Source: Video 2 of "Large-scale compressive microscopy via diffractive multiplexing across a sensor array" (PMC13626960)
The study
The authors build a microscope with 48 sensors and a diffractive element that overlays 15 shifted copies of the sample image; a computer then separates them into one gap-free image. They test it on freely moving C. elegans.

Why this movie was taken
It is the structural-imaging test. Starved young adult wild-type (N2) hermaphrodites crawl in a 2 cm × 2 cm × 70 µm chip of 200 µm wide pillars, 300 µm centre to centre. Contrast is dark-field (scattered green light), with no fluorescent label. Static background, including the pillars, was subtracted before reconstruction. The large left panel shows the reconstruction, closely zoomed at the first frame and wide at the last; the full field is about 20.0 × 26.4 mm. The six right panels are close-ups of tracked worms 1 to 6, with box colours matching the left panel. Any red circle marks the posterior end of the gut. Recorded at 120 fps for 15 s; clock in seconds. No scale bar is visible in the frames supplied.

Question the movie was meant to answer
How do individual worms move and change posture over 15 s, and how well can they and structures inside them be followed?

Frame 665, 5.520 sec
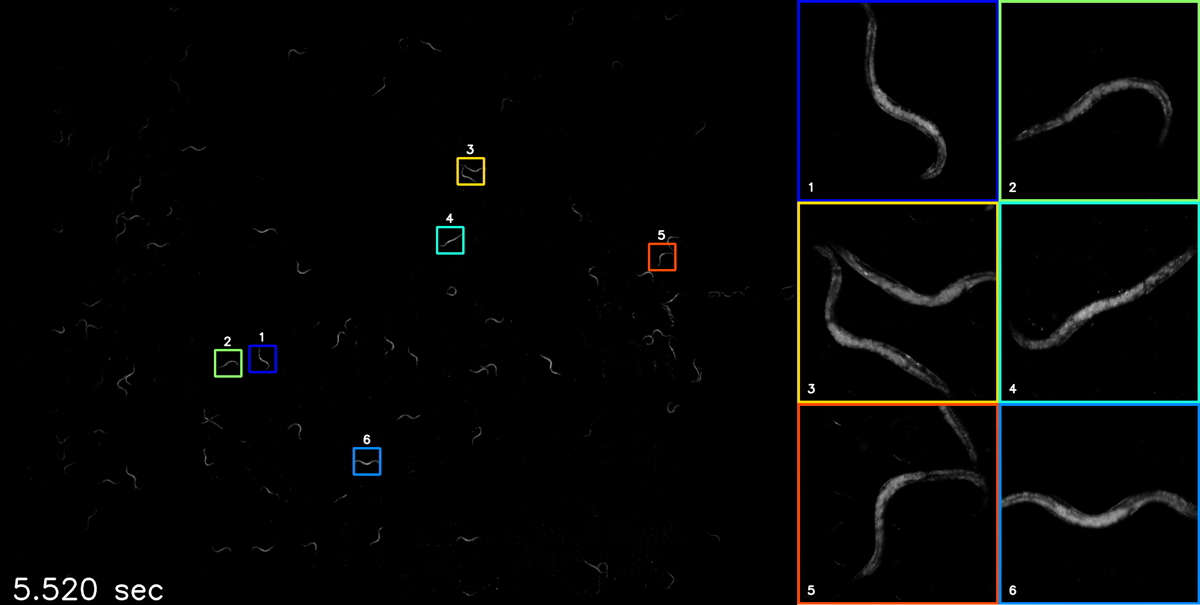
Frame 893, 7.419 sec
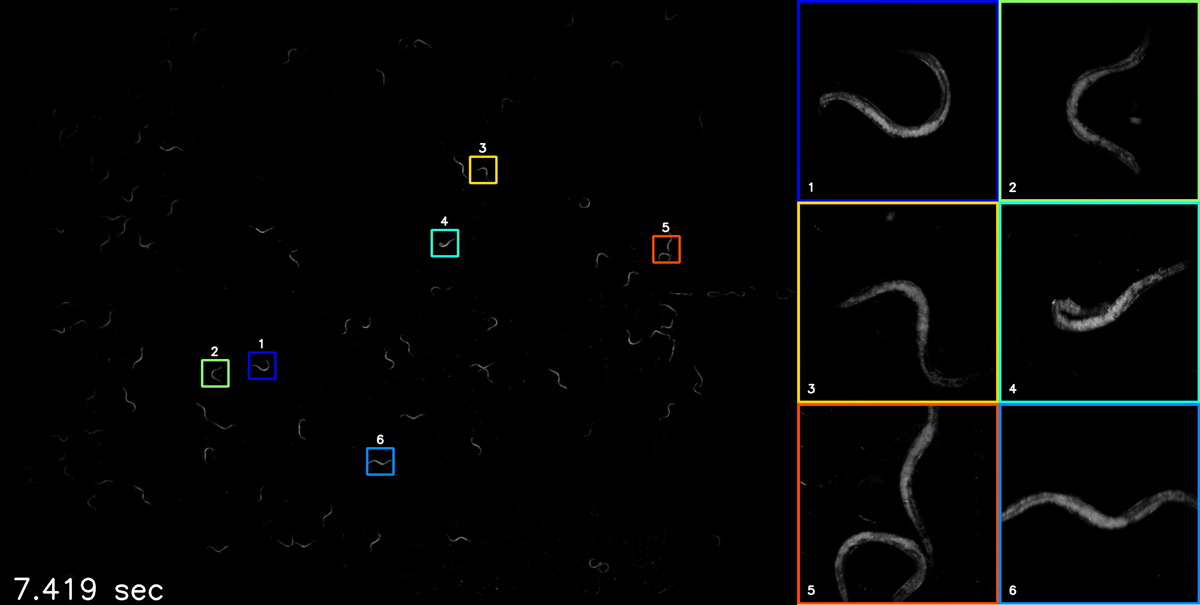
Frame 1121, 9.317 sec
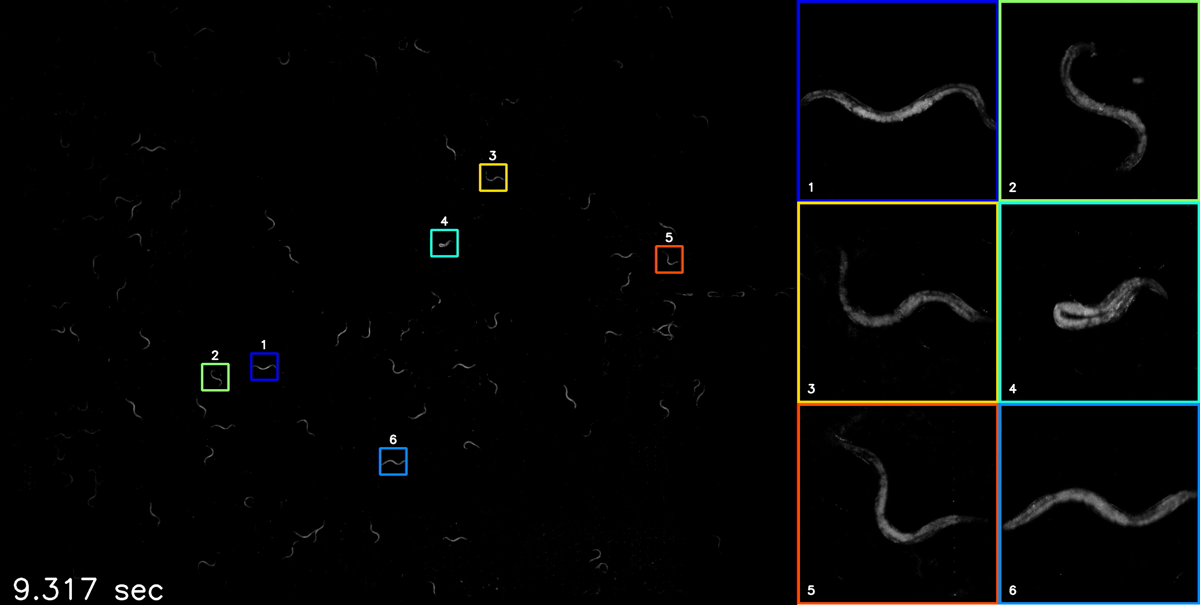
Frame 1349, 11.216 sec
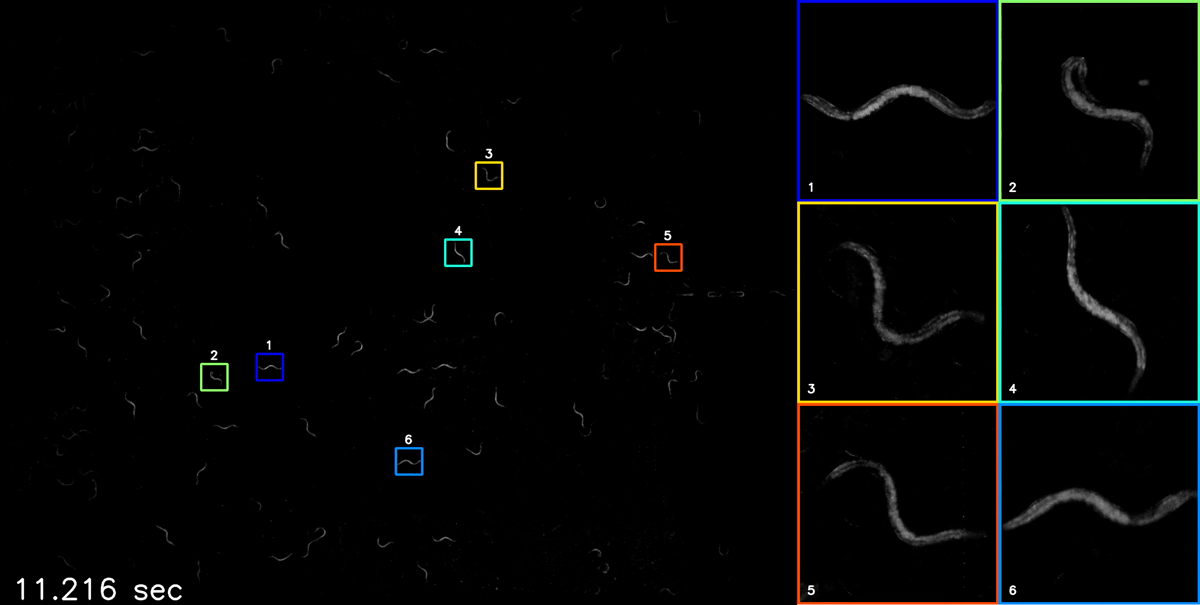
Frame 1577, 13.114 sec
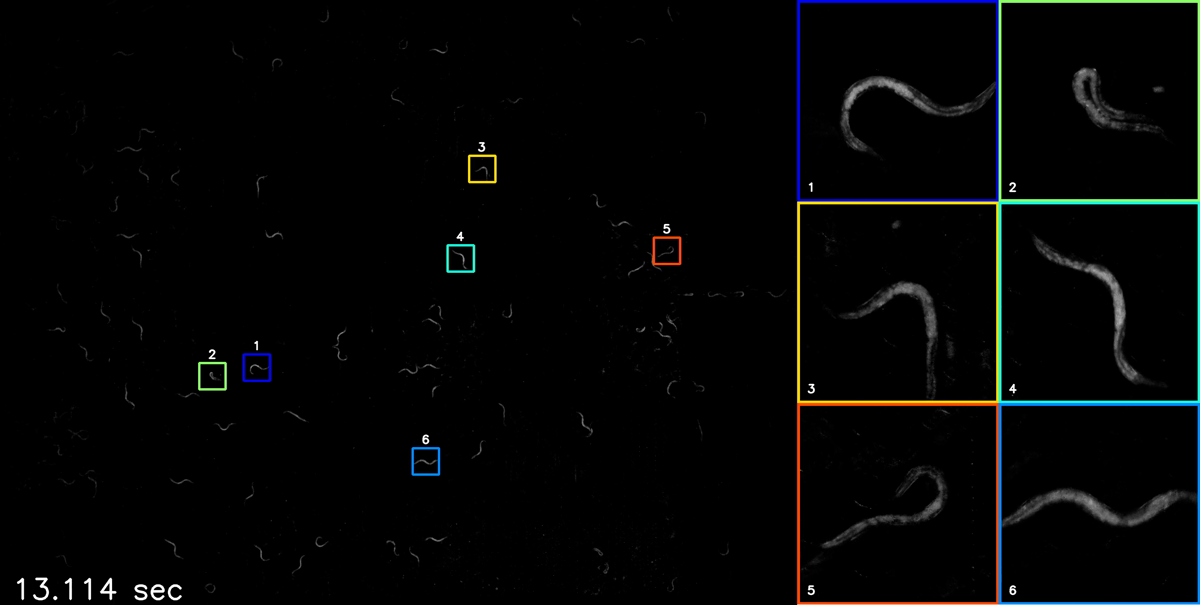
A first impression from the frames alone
Worm 6's stride and body wavelength may be locked to the pillar lattice. Seen: worm 6 holds its crests nearly fixed in the chip, and its posture recurs after about 1.8-2.4 s with an advance of a little over half a body length. Its wavelength looks like roughly 0.6 of a close-up panel. Scaling the tracking box against the stated 26.4 mm field makes a panel roughly 1 mm, so wavelength and stride are both very roughly 0.5-0.6 mm. Worm 1 shows a similar wavelength while lying along the same direction. Inference: this is close to twice the 300 µm pitch, or to the 520 µm repeat of a triangular array along one axis. The lattice may therefore set the stride while the nervous system sets only the tempo, which varied although stride hardly did. Known: worms in post arrays can fit their gait to the posts, but the natural wavelength on agar is of similar size, so this could be coincidence.

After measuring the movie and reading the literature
A crawling worm's stride matches the pillar spacing
In one 15-second recording, a worm crawling among pillars advanced one pillar repeat (about 520 µm) per body wave whether it went faster or slower, and six other straight tracks had the same wavelength.

First, what could not be done. No movie has another pillar pitch or an open chamber, so cause is inferred; the figure of this experiment could not be opened; worm 1's wavelength was not measured.

The first reader suspected that the pillars, subtracted from this movie, set worm 6's regular crawl. Worm 6 follows one path that hardly shifts in the chip: 12 µm of variation while the body passes. Its wavelength is 526 µm and semi-amplitude 57 µm. In six overlapping cycles it advanced 513-531 µm each, while the cycle took 1.83 to 2.53 s. Single-frame fits gave a longer 570 µm, probably a scaling error.

Pillars show up as places worms never go. The tracks of the other worms, with the six boxed worms masked, give a hexagonal lattice of pitch 301 µm; the Methods state 300 µm. Its repeat along worm 6's heading is 521 µm. Laid under worm 6, it puts a pillar inside 10 of 10 crests, 6 µm off on average. Five of six boxed worms keep off the predicted pillars, with about 0.2% of pixels well inside them against 32.5% by chance; worm 5, near the arena edge, does not (14%). Six of six other straight runs fitted, picked by eye, have wavelengths of 510-525 µm. The fluorescence movie's tracks share the symmetry, but stride cannot be measured there.

A stretched path hugging the pillars would have a semi-amplitude near 56 µm, as seen. The simplest explanation is mechanical: a fixed slalom with little slip, so stride equals lattice repeat. That the nervous system sets 'only the tempo' is untested and too strong, because the lattice permits other routes. At each junction of the open honeycomb a worm can go left or right. Strict alternation would give a 300 µm repeat; pairs of turns give 520 µm. Pairs make up 68.5% of 295 four-turn words in 73 track chains, alternation 2.7%; simulated random walkers gave about 29% and 13%. Chains are not separate worms, some long chains break the pattern, and girth alone could explain the preference: the worm is about 62 µm wide and the straight channel 60 µm.

Gait matched to posts is known in square arrays (PMC2430527). No report of it was found in the source passages read. A hexagonal-array paper, Lockery 2008, could not be read and may hold part of this. What remains new is the registration in a hexagonal array and the paired turns, both from one recording.

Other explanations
1. Coincidence with the natural wavelength. Against: 10 of 10 crests registered to pillars, same wavelength in 7 of 7 runs. For: 900 µm worms elsewhere have a 650 µm wavelength, similar enough to make 520 µm an easy fit. As sole cause 0.05; as contributor likely, untested.
2. Scale error. Against: track-derived pitch is 301 µm, and wavelength/pitch is 1.75 against √3 = 1.73, independent of absolute scale. For: the per-frame 570 µm estimate. 0.03.
3. Artefact of pillar subtraction. Against: outlines are continuous and the midline itself bends round pillars. The unsubtracted images are not available, so this is not directly tested. 0.03.
4. Twice the pitch (600 µm), the first reader's first alternative. Against: 510-526 µm. 0.01.
5. The paired-turn preference is purely steric (62 µm worm, 60 µm straight channel). Not excluded, 0.4. Single alternating turns do occur (15 of 118 complete runs at threshold 30).

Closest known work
Nearest opened: PMC2430527 (Park et al. 2008). Same: worms weave between posts, advance about one wavelength per cycle with minimal slip when post spacing is about half the wavelength, speed proportional to frequency, and pitch was varied. Differs: square array, larger posts, open liquid, enhanced swimming; it presumes hexagonal arrays do not support that mode.
PMC7530743 (NemaLife), opened in part: crawling wavelength in small deflectable square pillars, similar in three geometries and agar wavelength about 30% longer. This partly cuts against pillars setting wavelength in general, though those pillars bend aside.
Lockery et al. 2008 'Artificial dirt' (hexagonal posts, cited in PMC2430527): not found by search, and the id tried was not in the open collection; unread.
Left as new: the √3-axis registration in a hexagonal array and the paired-turn excess.

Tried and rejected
Brute-force pillar-hole scan returned no output. Per-frame wavelength (570 µm) set aside as probably biased. Of 9 planned straight segments, 6 were fitted; one lay outside the image and stopped the script, so two more (one diagonal, and worm 6 at low resolution) were never fitted. Residual speckle at lower right gave the lattice spacing at 0° and 60° but weaker. Turn calling at four thresholds: paired words 61-69% (n = 60-385), LRLR 0-3.4%; chains broken at branch points are excluded, one worm can give several chains, and a slightly different edge rule gave 63 chains at threshold 30 against 73. Simulated LRLR walks were recovered at 98-99%, so their rarity is not a detection failure. Worm 5's misfit was not resolved.

